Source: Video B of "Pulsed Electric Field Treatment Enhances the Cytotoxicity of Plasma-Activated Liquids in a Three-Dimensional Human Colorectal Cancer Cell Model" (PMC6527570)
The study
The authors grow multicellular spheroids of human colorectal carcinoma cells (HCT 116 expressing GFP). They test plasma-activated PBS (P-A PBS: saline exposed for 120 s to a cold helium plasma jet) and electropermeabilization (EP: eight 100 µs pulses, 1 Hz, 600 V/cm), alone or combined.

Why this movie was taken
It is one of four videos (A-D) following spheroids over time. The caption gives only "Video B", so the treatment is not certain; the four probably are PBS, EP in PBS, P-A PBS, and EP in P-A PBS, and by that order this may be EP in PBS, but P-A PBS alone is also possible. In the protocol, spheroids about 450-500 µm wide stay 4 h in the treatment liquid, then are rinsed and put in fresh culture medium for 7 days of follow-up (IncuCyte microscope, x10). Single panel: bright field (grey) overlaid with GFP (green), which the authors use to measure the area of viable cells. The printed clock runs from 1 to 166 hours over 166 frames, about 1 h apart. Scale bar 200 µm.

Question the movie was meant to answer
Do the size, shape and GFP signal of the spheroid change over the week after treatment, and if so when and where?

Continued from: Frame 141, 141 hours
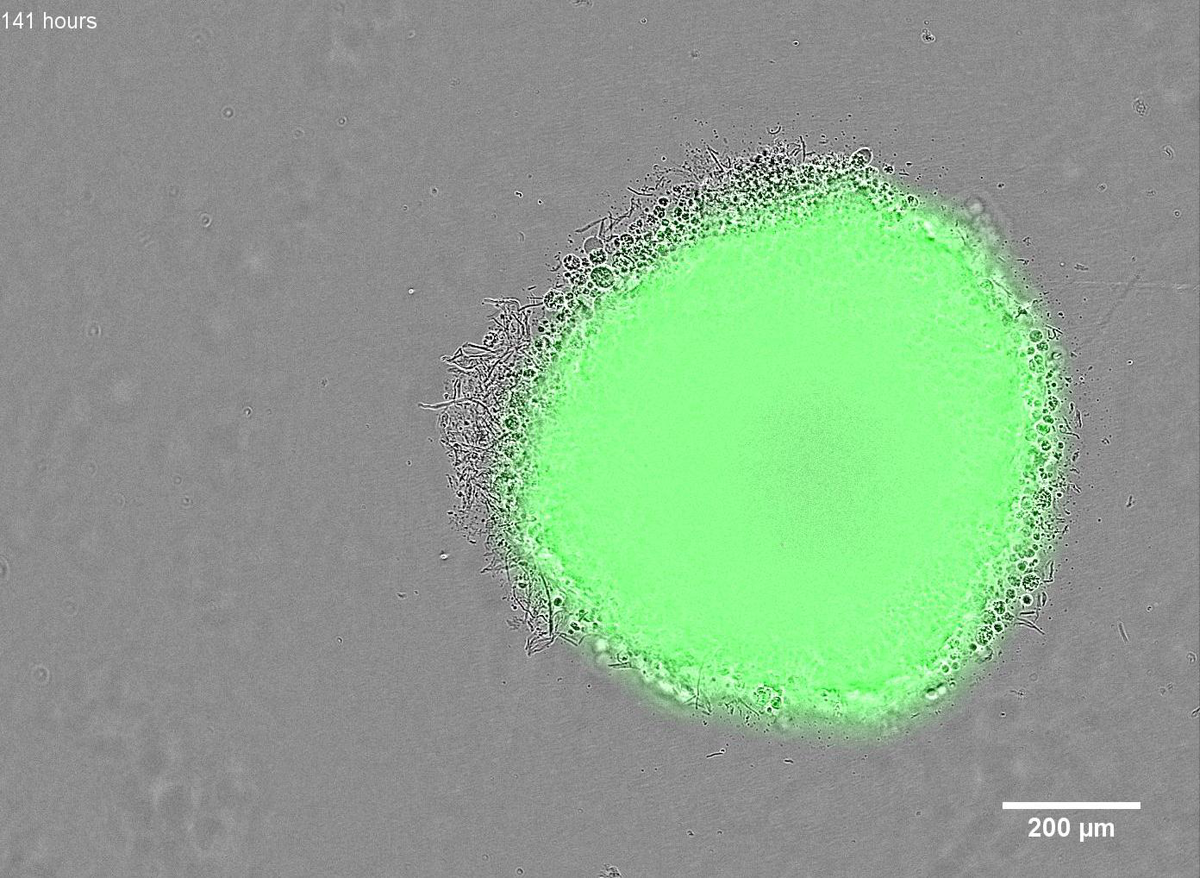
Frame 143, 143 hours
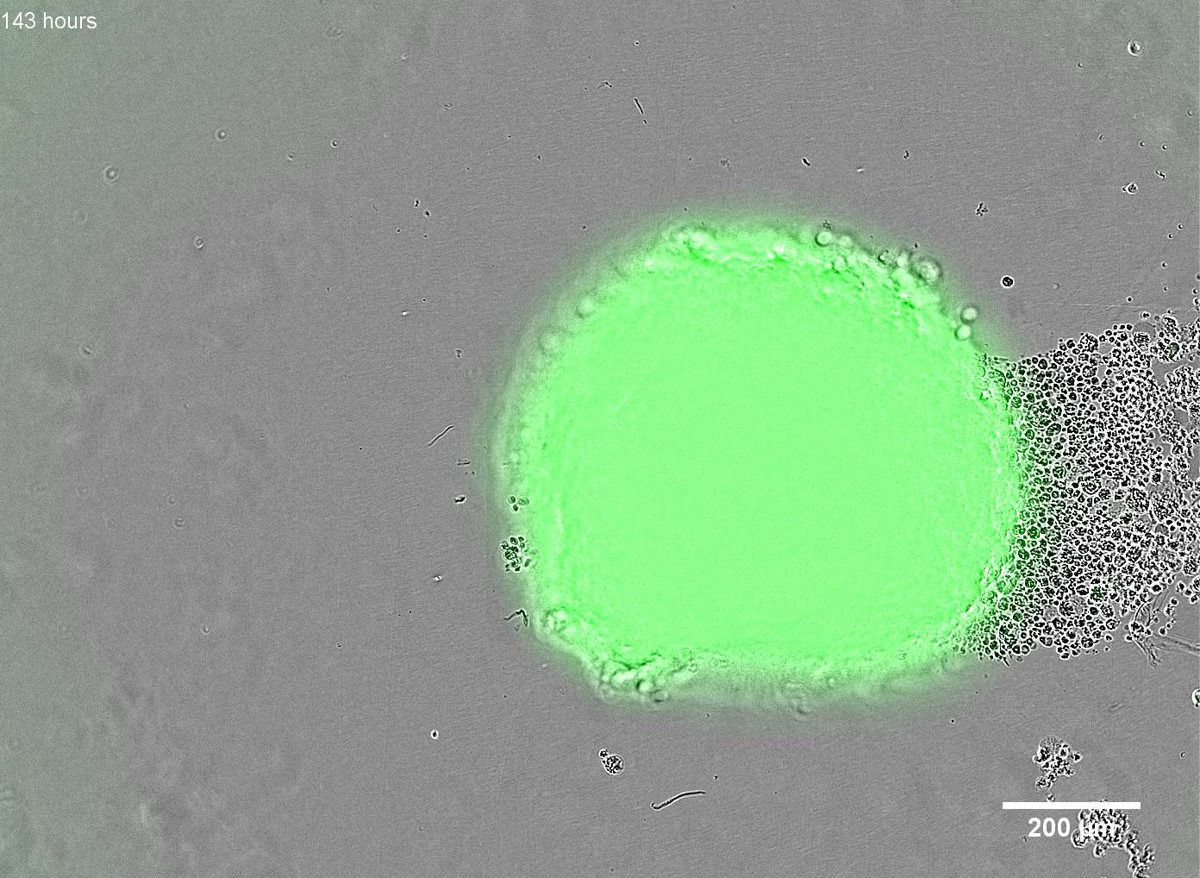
The spheroid has been stripped of its loose shell, and its living body persists. By 142 hours the fringe of dead cells and fibres that collected over days is gone from most of the surface, leaving a compact, GFP-filled edge with only scattered round cells attached, and a blurred mass of cells already lies below focus beside one flank. At 143 hours, with focus near the floor, that mass resolves into a sheet of separate round cells, mostly GFP-poor, spreading at least 250 µm. A new wave of death would hardly produce this in an hour. A medium change is the likely cause: diffuse background returns as at 5 hours, in Videos A and C in the same hour too, and C's loose cells also scatter. It probably rolled this spheroid off cells that had built up around and beneath it, so it was not firmly anchored. In other work, changing medium likewise released masses of detached cells from HCT 116 spheroids electroporated with calcium [PMC7072520].

The body now measures about 770 by 710 µm, smaller than at 141 hours, whereas the probable control (Video A) hardly changes; lost rim and a new orientation can explain that without mass killing. The central dim patch also vanishes, which favours light blocked by dead cells underneath over core stress, although saturation still hides the core.

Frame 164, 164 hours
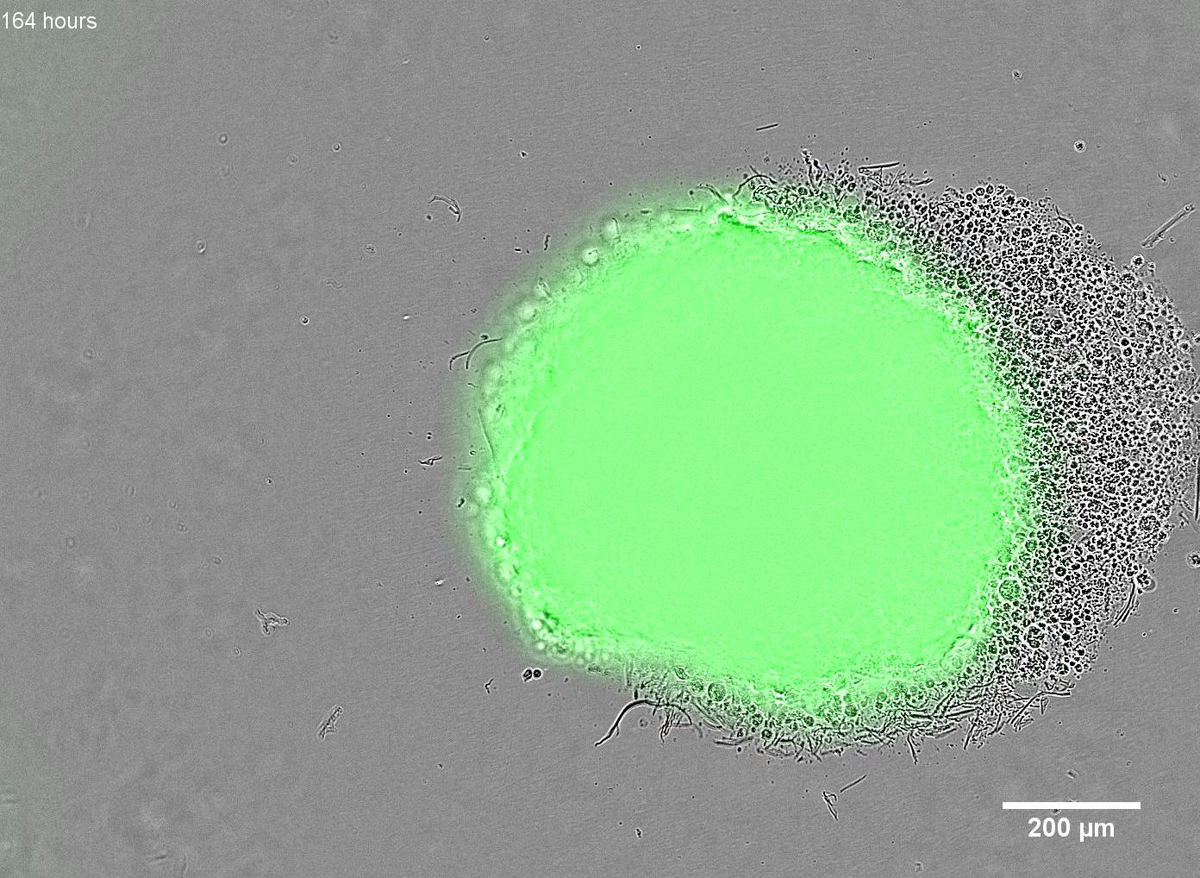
The loose cells are gathering back around the spheroid while its GFP-retaining body resumes slow growth. The sheet broadens along the neighbouring flanks within about four hours, then more slowly closes into a crescent around roughly half the surface, its outer edge now rounded and about 250 µm from the body. Inert fibres collect at the same border, so gravity in a probably concave well, with mild stickiness, explains this better than migration or new shedding. The sheet stays nearly without GFP, consistent with mostly dead cells. The 143-hour disturbance therefore displaced this material more than removed it, and the earlier fringe may also have been partly resettled debris.

The body widens from about 770 by 710 µm to roughly 810 by 780 µm, mainly away from the sheet and on the flanks beside it. That fits net division in the outer layer, where round GFP-bearing cells stand out on the exposed side, though settling or pushing by the sheet could contribute. Saturation still hides the core.

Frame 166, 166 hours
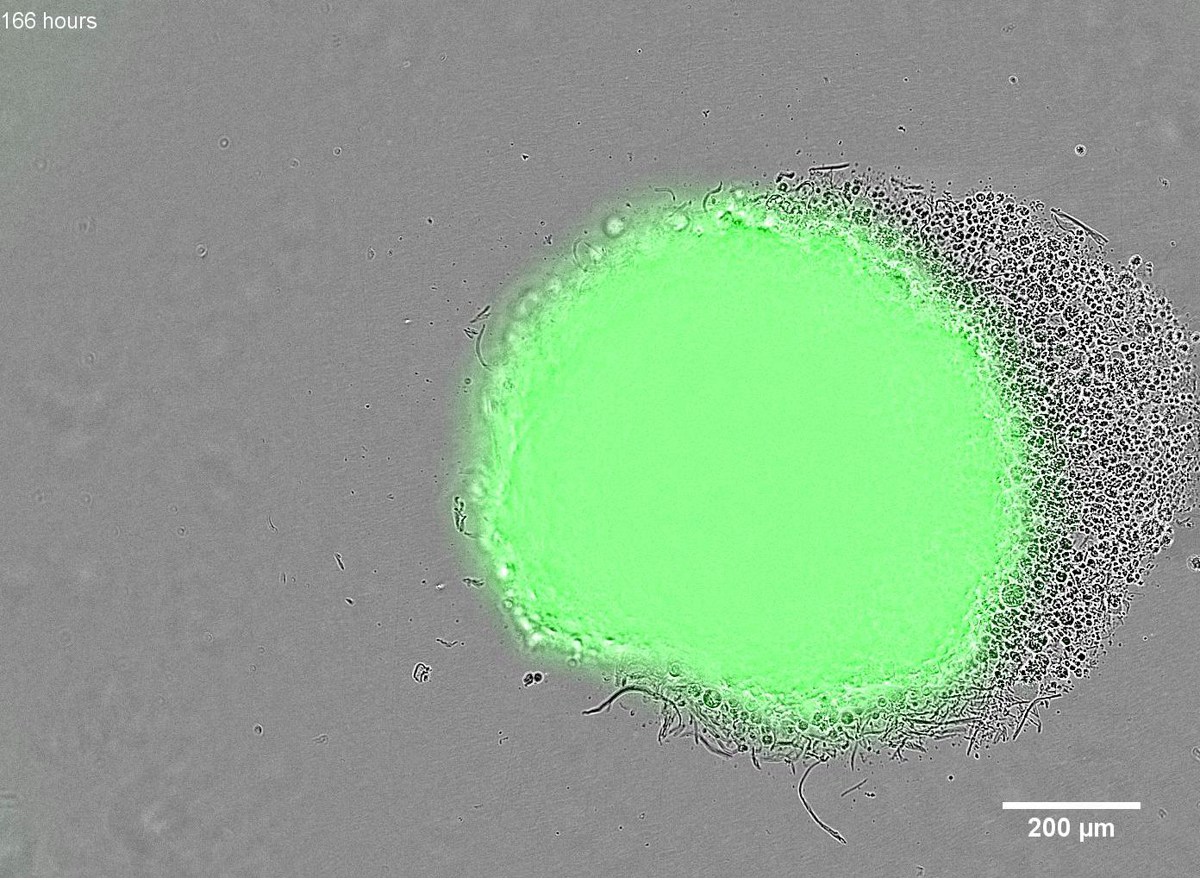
The living spheroid ends the week in steady state: its GFP-retaining body stays at about 810 by 780 µm, and its edge loses neither cells nor signal in these two hours. A granular round body about 30 µm wide keeps its place where living rim meets the mostly dead sheet, so it is at least loosely held; it could be a swollen or giant cell, or a tight group. Fibres and small debris on the open floor shift or arrive nearer the spheroid while the sheet barely changes, consistent with slow passive settling.

Over the week, the projected GFP area has risen about 2.3-fold. If the body stayed near-spherical, volume has risen about 3.5-fold, under two doublings against about eight in unrestricted culture. Survivors therefore probably grew, limited by diffusion, arrest or death. The probable PBS control (Video A) starts at the same area and rises about 2.9-fold, so most of the slowing is shared by all large spheroids and treatment cost this one a modest part. Saturation still hides the core.

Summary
The HCT 116 spheroid is an avascular mass whose cells keep GFP while they make protein and hold their membranes sealed. At 1 hour, in the treatment liquid, it measured about 530 by 580 µm. After the move to medium between 4 and 5 hours its rim loosened and spread to about 670 by 660 µm by 9 hours, too fast for division. By 13 hours the body had tightened to about 600 by 570 µm, probably as cadherin contacts and cortical tension recovered. From 12-13 hours, GFP-poor, probably dead cells collected outside it, forming a clump that stopped growing after about 33 hours.

The GFP-retaining body then enlarged slowly, reaching about 670 by 660 µm at 76 hours and 780 by 760 µm at 121 hours, probably because outer-layer division slightly outpaced arrest and death. At 142-143 hours a disturbance, very probably a medium change, displaced the loose cells and exposed a wide sheet of them. They regathered as a crescent while the body reached about 810 by 780 µm by 166 hours.

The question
Size, shape and GFP area all change: early rim loosening, then slow enlargement, with projected GFP area rising about 2.3-fold over the week. The living body stays broadly round but grows less regular, with an asymmetric GFP-poor fringe: beside one flank at 76 and 121 hours, and a broad crescent at 166 hours. No lasting loss of GFP appears in the interior.

The other videos help to read this. Video A, probably the PBS control, loosens and tightens in the same way at the same hours, so that episode reflects the change of liquid. It forms no dead-cell clump and grows about 2.9-fold. The spheroids of Videos C and D come apart and lose most or all GFP within hours of the medium change. Video B is therefore a mild effect: cells die and are shed, but the tumour survives and regrows. This fits EP alone better than P-A PBS. In other work, HCT 116 spheroids given electroporation alone stayed cohesive but grew more slowly [PMC7072520], while two plasma-activated liquids cut HCT 116 GFP area by 20-55% in a day [PMC7140060]. The label still is not certain, each video shows one spheroid, saturation hides GFP intensity and core death, and flattening could inflate the area.

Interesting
The growth deficit arises early. From 13 to 51 hours GFP area rises 1.30-fold here against 1.53-fold in Video A; from 51 to 141 hours it rises 1.45-fold against 1.50-fold. Treatment may have removed dividing outer cells, after which survivors resumed a near-normal pace. I am fairly confident of the timing in these two spheroids, less of the cause. EdU labelling and a death dye at 12, 24, 48 and 72 hours, in many spheroids, would test it.

The sheet exposed at 143 hours suggests that dead cells collect beneath or around the spheroid, where projected GFP area misses them. The dim central patch that grew from about 121 hours and vanished at 142 hours may have been their shadow. I am confident that much material was displaced, but less sure where it had been or that all of it was dead. Propidium iodide with confocal z-stacks, before and after gentle rinsing, would show this.

Large round bodies about 30-40 µm wide appear as a GFP-bearing pair beside the clump by 29 hours, at the rim by 109 hours and beside the sheet at 166 hours. They could be giant polyploid survivors, swollen dying cells or tight groups. My confidence in giant cells is low. Membrane and DNA staining, DNA-content cytometry and regrowth of isolated bodies would separate these.

